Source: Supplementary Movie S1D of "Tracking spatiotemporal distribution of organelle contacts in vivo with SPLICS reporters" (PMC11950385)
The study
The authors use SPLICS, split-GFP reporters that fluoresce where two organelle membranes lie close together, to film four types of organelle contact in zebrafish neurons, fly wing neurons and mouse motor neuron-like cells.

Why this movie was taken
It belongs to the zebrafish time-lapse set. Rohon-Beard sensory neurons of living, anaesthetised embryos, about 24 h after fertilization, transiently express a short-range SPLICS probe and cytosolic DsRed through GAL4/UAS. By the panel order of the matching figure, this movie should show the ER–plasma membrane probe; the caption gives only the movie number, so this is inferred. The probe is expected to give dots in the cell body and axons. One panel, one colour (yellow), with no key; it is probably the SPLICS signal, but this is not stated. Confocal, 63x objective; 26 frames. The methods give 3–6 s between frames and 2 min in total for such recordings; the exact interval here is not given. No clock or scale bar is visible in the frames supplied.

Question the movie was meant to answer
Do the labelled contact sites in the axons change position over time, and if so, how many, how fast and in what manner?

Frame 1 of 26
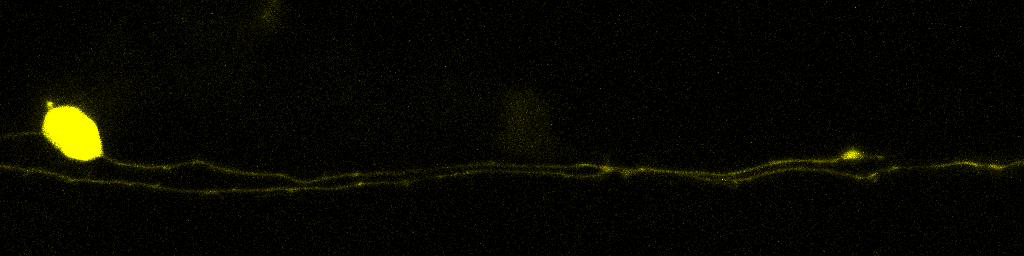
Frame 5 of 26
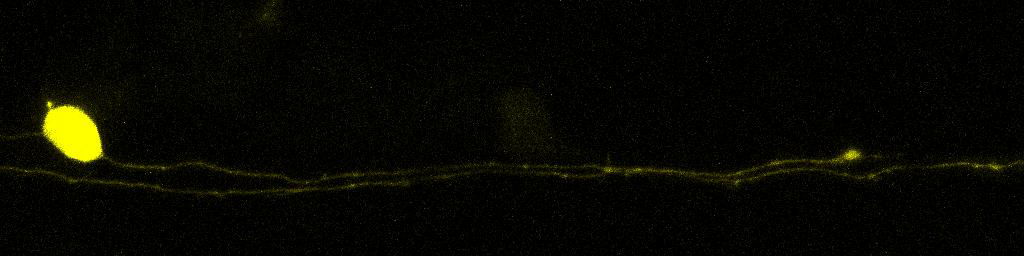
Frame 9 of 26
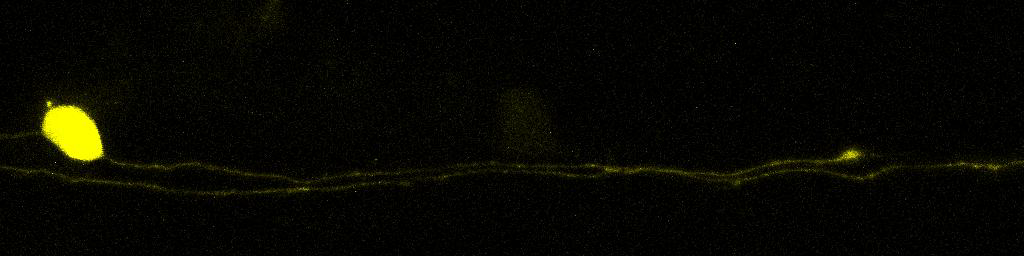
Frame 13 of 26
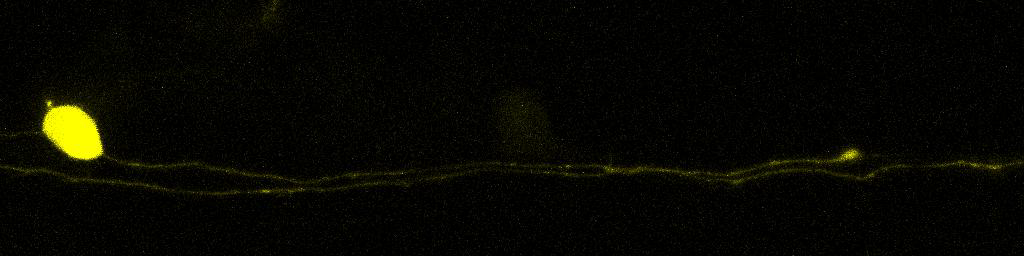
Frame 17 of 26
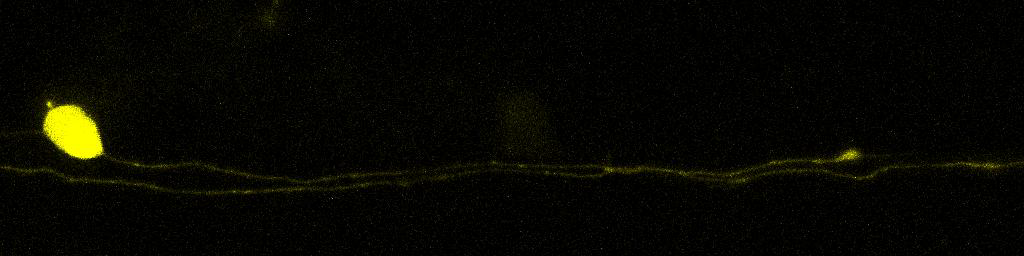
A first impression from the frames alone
All convincing net runs go toward the soma's end of the field. Frames show about five sites making net runs toward the visible soma's end, with no convincing long run the other way. On the visible neuron's axon this is retrograde, if the axon is traced correctly; on the neighbour it is retrograde only if its unseen soma lies on the same side. ER–plasma membrane contacts would be expected to be mostly anchored, and ER-driven movement would be expected in both directions. A one-way bias suggests (inference) that the reporter is partly internalised into endosomes or lysosomes returning to the soma, or that dynein drags ER with its contacts. Five sites are too few to prove a bias.

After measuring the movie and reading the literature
One-way contact-site runs, too few to interpret
In this one recording, all six net runs of fluorescent spots on two fish nerve fibres end nearer the visible cell body's side, but they are perhaps only four independent events, the owner of one fibre is unknown, and the same probe drifts the other way in the one mouse cell film opened.

The tests that would establish a soma-directed rule could not be run: there is no second zebrafish film of this probe, the lower axon's soma is unseen, and no endosome, lysosome or ER marker was filmed.

What is seen is clear. After registration and tracing of both axons, bright dots make stop-and-go runs, and six of six net runs end nearer the left, where the visible soma lies. Two are on the axon leaving that soma, about 18 and 16 um long. Four are on the neighbour, including runs of about 40 and 25 um; one is weak. Drift is about one pixel and no frame repeats. The directional index survives removing any single run. One correction: the site nearest the soma goes left and then returns, with almost no net movement, so movement the other way is not absent.

Several measurements go against reading this as a bias. Some runs merge or may split, leaving about four independent events (p=0.125). The distal field shows no direction, a simple tracker did not beat shuffled frames, and injected rightward runs were found in only 13 of 20 trials. The neighbour cannot be assigned to a soma, so only two net runs are retrograde by tracing. Most telling, the same index is strongly one-way to the right in the ER-mitochondria film, from a single object, and leans right in both other films of this probe, apparently outward in the mouse cell. One-way outcomes are what films with few movers can give.

The source paper used this field in Fig. 2D, where kymograph and arrows show the main leftward run. Its authors call the behaviour of ER-PM dots unexpected, suggest that the marked membranes may be motor cargo, note the poor fit with confined contacts, and name retrograde versus anterograde as open because zebrafish projections overlap. The suspicion is therefore largely theirs; only the count of direction is added.

Retrograde cargo in zebrafish sensory axons is well known, alongside anterograde traffic. In worm axons a tether used to mark ER-PM contacts is mobile where dendritic dots are fixed, a warning that moving axonal dots may not be such contacts.

I favour ordinary motor transport sampled too briefly (about 65%), with a real retrograde carrier bias next (about 20%); motor and carrier identity are inferred, not tested. Kymographs of singly labelled neurons with Rab7 or LAMP1 would settle it.

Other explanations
1. Truly retrograde carriers (endosome, lysosome or signalling endosome holding the joined reporter, moved by dynein). For: 2 of 2 net runs on the axon of known soma go toward that soma, from the side of a bright swelling at x about 850 that may be its tip (inference); speeds fit. Against: n=2 on that axon, site C returns, no marker, the same probe leans outward in the one mouse film. About 20%.
2. Dynein dragging ER with its contacts. No ER marker; small isolated dots stepping up to 36-38 px/frame look more like vesicles than a continuous network (inference). About 5%.
3. The lower-axon runs (4 of the 6) are anterograde for an unseen soma beyond the right edge. That axon spans the field; only a faint thread lies between it and the visible soma, and a spot at x about 48 in f26 lies beyond the thread. Not excluded; it is compatible with two-way transport, about 8% as the separate main account.
4. Drift, bleaching, aliasing or display artefact: drift about 1 px, runs of 23-226 px beside static dots. About 2%.

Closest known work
Nearest: PMC11950385 (opened), same movie and main run, vesicle-cargo idea raised, direction left open; what is left as new is only the count of 6 leftward net runs. PMC3585007 (opened): zebrafish lateral-line axons, Jip3 cargo and other organelles move both ways, frequent retrograde lysosomes; same kind of motion, different label and nerve. PMC6718271 (opened): Ret51 particles in zebrafish sensory axons move both ways, 7.33 retrograde vs 5.93 anterograde (normalised counts); surface-derived cargo without one-way traffic. PMC8507493 (opened): in C. elegans, ESYT-2 puncta are highly mobile in the axon and immobile in the dendrite, and the authors suggest the mobile ones may mark other contacts; direction not given in the passages read. PMC7699637 (opened): probe design; no axonal direction in the passages read. PMC6385319 (abstract only): Rab5 endosomes, both ways with strong retrograde bias. PMC5427517 (abstract only): plasma-membrane-derived retrograde carriers.

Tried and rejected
Drift, duplicate frames and bleaching. Greedy peak tracker, not separable from shuffled frames. Faint soma thread as a way to assign the lower axon: unresolved. Distal field x>620: no direction found. Shuffled-frame p as proof of bias: rejected, since single movers in other films also pass it. Segment counts in other movies are rough: S1A is one broad mover counted several times, and debris crosses the S3D path; S3D was re-measured without it. Searches for direction of SPLICS contacts found nothing beyond the source paper.

